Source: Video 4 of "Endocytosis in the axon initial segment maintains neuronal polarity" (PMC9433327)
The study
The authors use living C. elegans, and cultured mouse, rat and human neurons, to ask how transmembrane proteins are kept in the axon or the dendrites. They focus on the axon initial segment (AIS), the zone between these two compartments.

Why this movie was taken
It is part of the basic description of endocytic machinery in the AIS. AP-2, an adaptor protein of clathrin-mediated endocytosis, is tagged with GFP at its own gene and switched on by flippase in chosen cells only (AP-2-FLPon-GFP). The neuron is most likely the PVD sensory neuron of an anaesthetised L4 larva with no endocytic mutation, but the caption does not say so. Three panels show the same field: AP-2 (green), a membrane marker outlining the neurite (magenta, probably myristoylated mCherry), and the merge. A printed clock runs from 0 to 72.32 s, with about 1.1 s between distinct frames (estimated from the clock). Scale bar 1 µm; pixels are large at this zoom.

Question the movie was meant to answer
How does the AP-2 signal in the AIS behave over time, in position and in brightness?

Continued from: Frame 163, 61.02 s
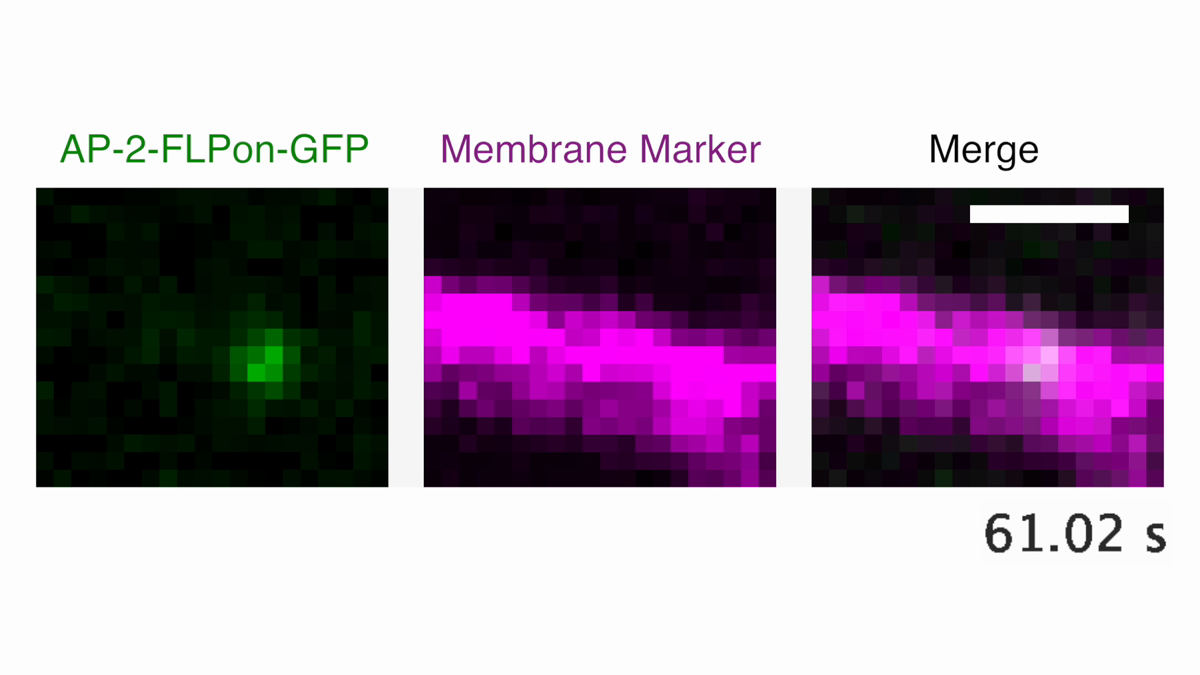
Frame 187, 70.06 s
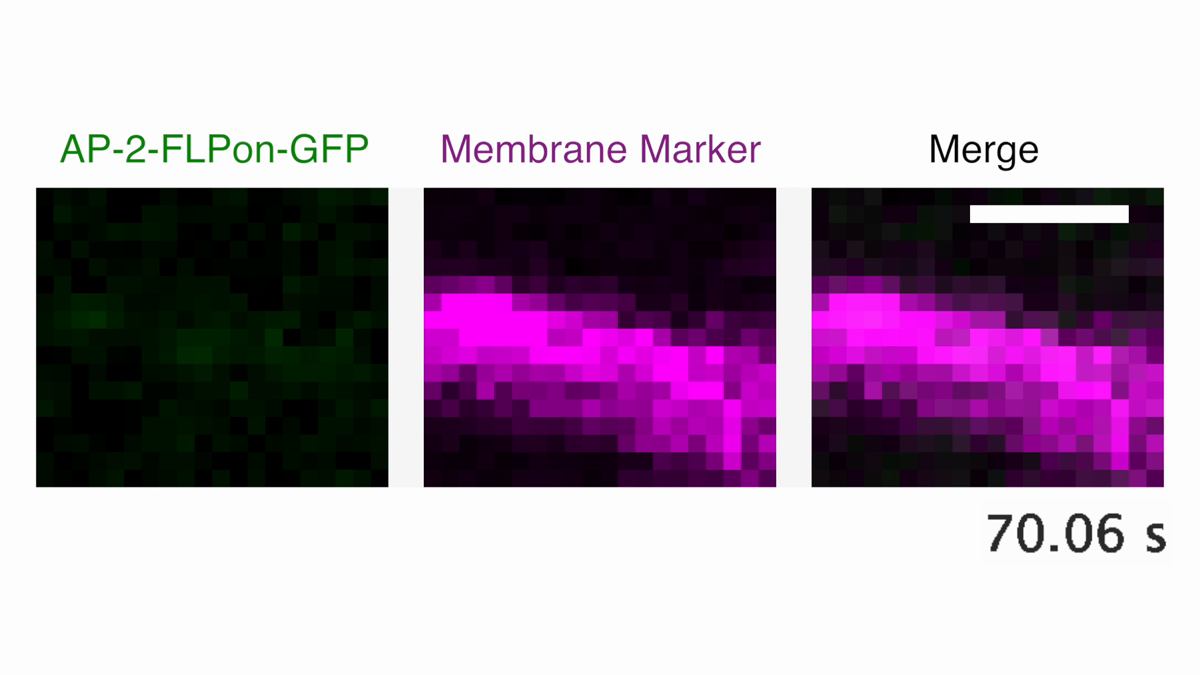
AP-2 has now left its long-held site in the initial segment, the first loss in this movie that does not reverse. The assembly first strengthens to its highest level since about 19 s, compact and bright at 62.15–63.28 s. It is clearly weaker by 65.54 s, faint at 66.67–67.80 s, and by 68.93 s the site is no brighter than the neurite around it, as it still is at 70.06 s. Over the decline the fading spot shifts only about 0.15 µm toward the thick part and is not seen travelling away, so AP-2 probably dispersed in place.

Loss within about 6 s of a peak matches the end of a coated pit, when the vesicle pinches off and AP-2 returns to the cytosol; in other cells uncoating takes about 6–10 s (PMC2731173). An abortive pit losing its coat would look the same. Weak AP-2 signal in the thin part roughly doubles at 63.28–65.54 s, beginning while the spot is still bright, then drops back at 66.67 s. A brief tilt could do this, but the spot does not return when the thin part dims, so tilting alone poorly explains the loss. Bleaching poorly explains so fast a drop after a bright peak.

A long-lived structure now looks less likely: at least 63 s old at its last bright peak, the assembly behaves like a coated pit of ordinary lifetime.

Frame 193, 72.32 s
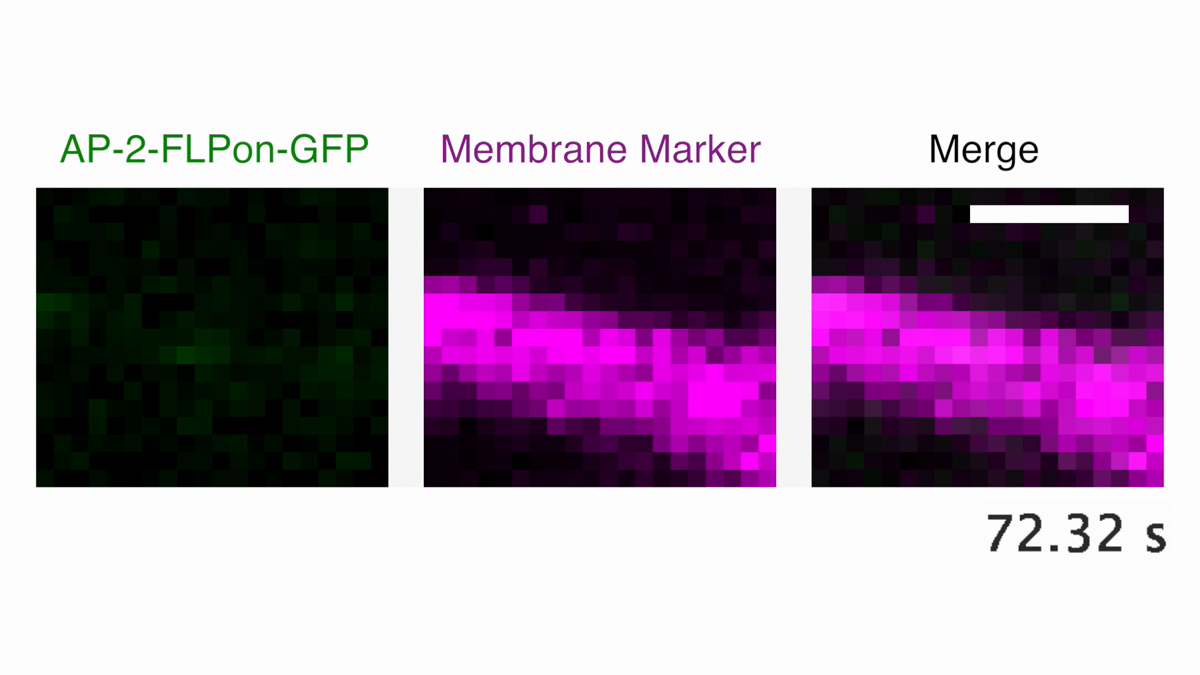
AP-2 stays absent from its long-held site in the initial segment, which remains no brighter than the surrounding neurite through 72.32 s. What weak AP-2 signal remains is elsewhere: a faint patch about 0.4–0.7 µm from the lost assembly, toward the thin part. It is barely visible at 70.06 s, brightens to a tiny spot for a single frame at 71.19 s, and is a faint smudge again at 72.32 s, far below the earlier assembly. Because it recurs at nearly the same place in three frames, it could be the first molecules of a new endocytic site, or AP-2 dispersed along the neurite; the one-frame brightening alone could be noise. It is too far from the lost assembly to count as its remnant.

The site has now been empty for about 3 s and dim for about 6 s while the neurite's membrane stays bright, so net loss is more likely, though tilting is not fully excluded. Overall, AP-2 gathered at one site over about 12 s, held a confined position for about a minute with fluctuating brightness, then dispersed within about 6 s without visible travel. That fits a membrane-attached coated pit of ordinary lifetime finishing or aborting, but without cargo or a scission marker the movie cannot show internalisation.

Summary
The axon initial segment is the zone that transmembrane proteins must cross between dendrite and axon. AP-2 can capture them there by binding their tails and recruiting clathrin beneath the plasma membrane. In this neuron, probably PVD, AP-2 formed at one site and later disappeared from it. It began as a weak, uneven patch at 0 s, condensed into one compact assembly over the next 6–10 s, and more than doubled in amount by about 12 s. It held that level to about 16 s, fell by about a third by 20 s, then stayed roughly level with a slow gain of about a fifth between 34 and 61 s. The assembly drifted slightly toward the thick neurite, moved back about 0.35 µm between 31.64 and 33.90 s, then mostly stayed within 0.1–0.2 µm. After a last bright phase at 62–63 s, AP-2 fell to the level of the surrounding neurite by 68.93 s and had not recovered by 72.32 s, while membrane signal remained. Gathering, a plateau and quick loss in place fit a coated pit forming and then finishing or aborting. Neurite tilting or defocus may explain many smaller fluctuations, and perhaps part of the loss.

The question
Largely. In position, AP-2 stays confined: its assembly remains within about 0.5 µm for over a minute, with back-and-forth shifts but no sustained travel. In brightness, it builds up over about 12 s, fluctuates around a lower plateau, then is lost within about 6 s of its last peak and stays low to 72.32 s. That is the behaviour expected of a membrane-attached, dynamic endocytic site. The movie follows only one clear site, already weakly present at 0 s, so its very first molecules and exact lifetime are unseen; it lasted at least about 68 s. It also cannot show scission or cargo uptake, and neurite movement with large pixels limits what small changes mean.

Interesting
1. The AP-2 assembly lasts about as long as ordinary coated pits: AP-2-marked pits in other cells average 56–60 s and uncoat in about 6–10 s, while flat plaques last several minutes (PMC2731173). In mammalian neurons, initial-segment pits sit in clearings of the spectrin mesh and are described as long-lived and stalled until stimulation (PMC12893284); this single site does not show such stalling. Confidence: moderate for the duration, low for the comparison. Test: compare many lifetimes with and without spectrin, with clathrin and dynamin labelled.

2. The assembly shifts about 0.35 µm in 2.3 s without dispersing. It may slide with the membrane, or the neurite may roll. Confidence: low. Test: fast 3D imaging with a fixed membrane landmark.

3. In the last three frames, the faint remaining AP-2 signal lies about 0.4–0.7 µm from the lost assembly, toward the thin part. It could be a new site, dispersed AP-2 or noise. Confidence: very low. Test: record longer and map where new assemblies form.

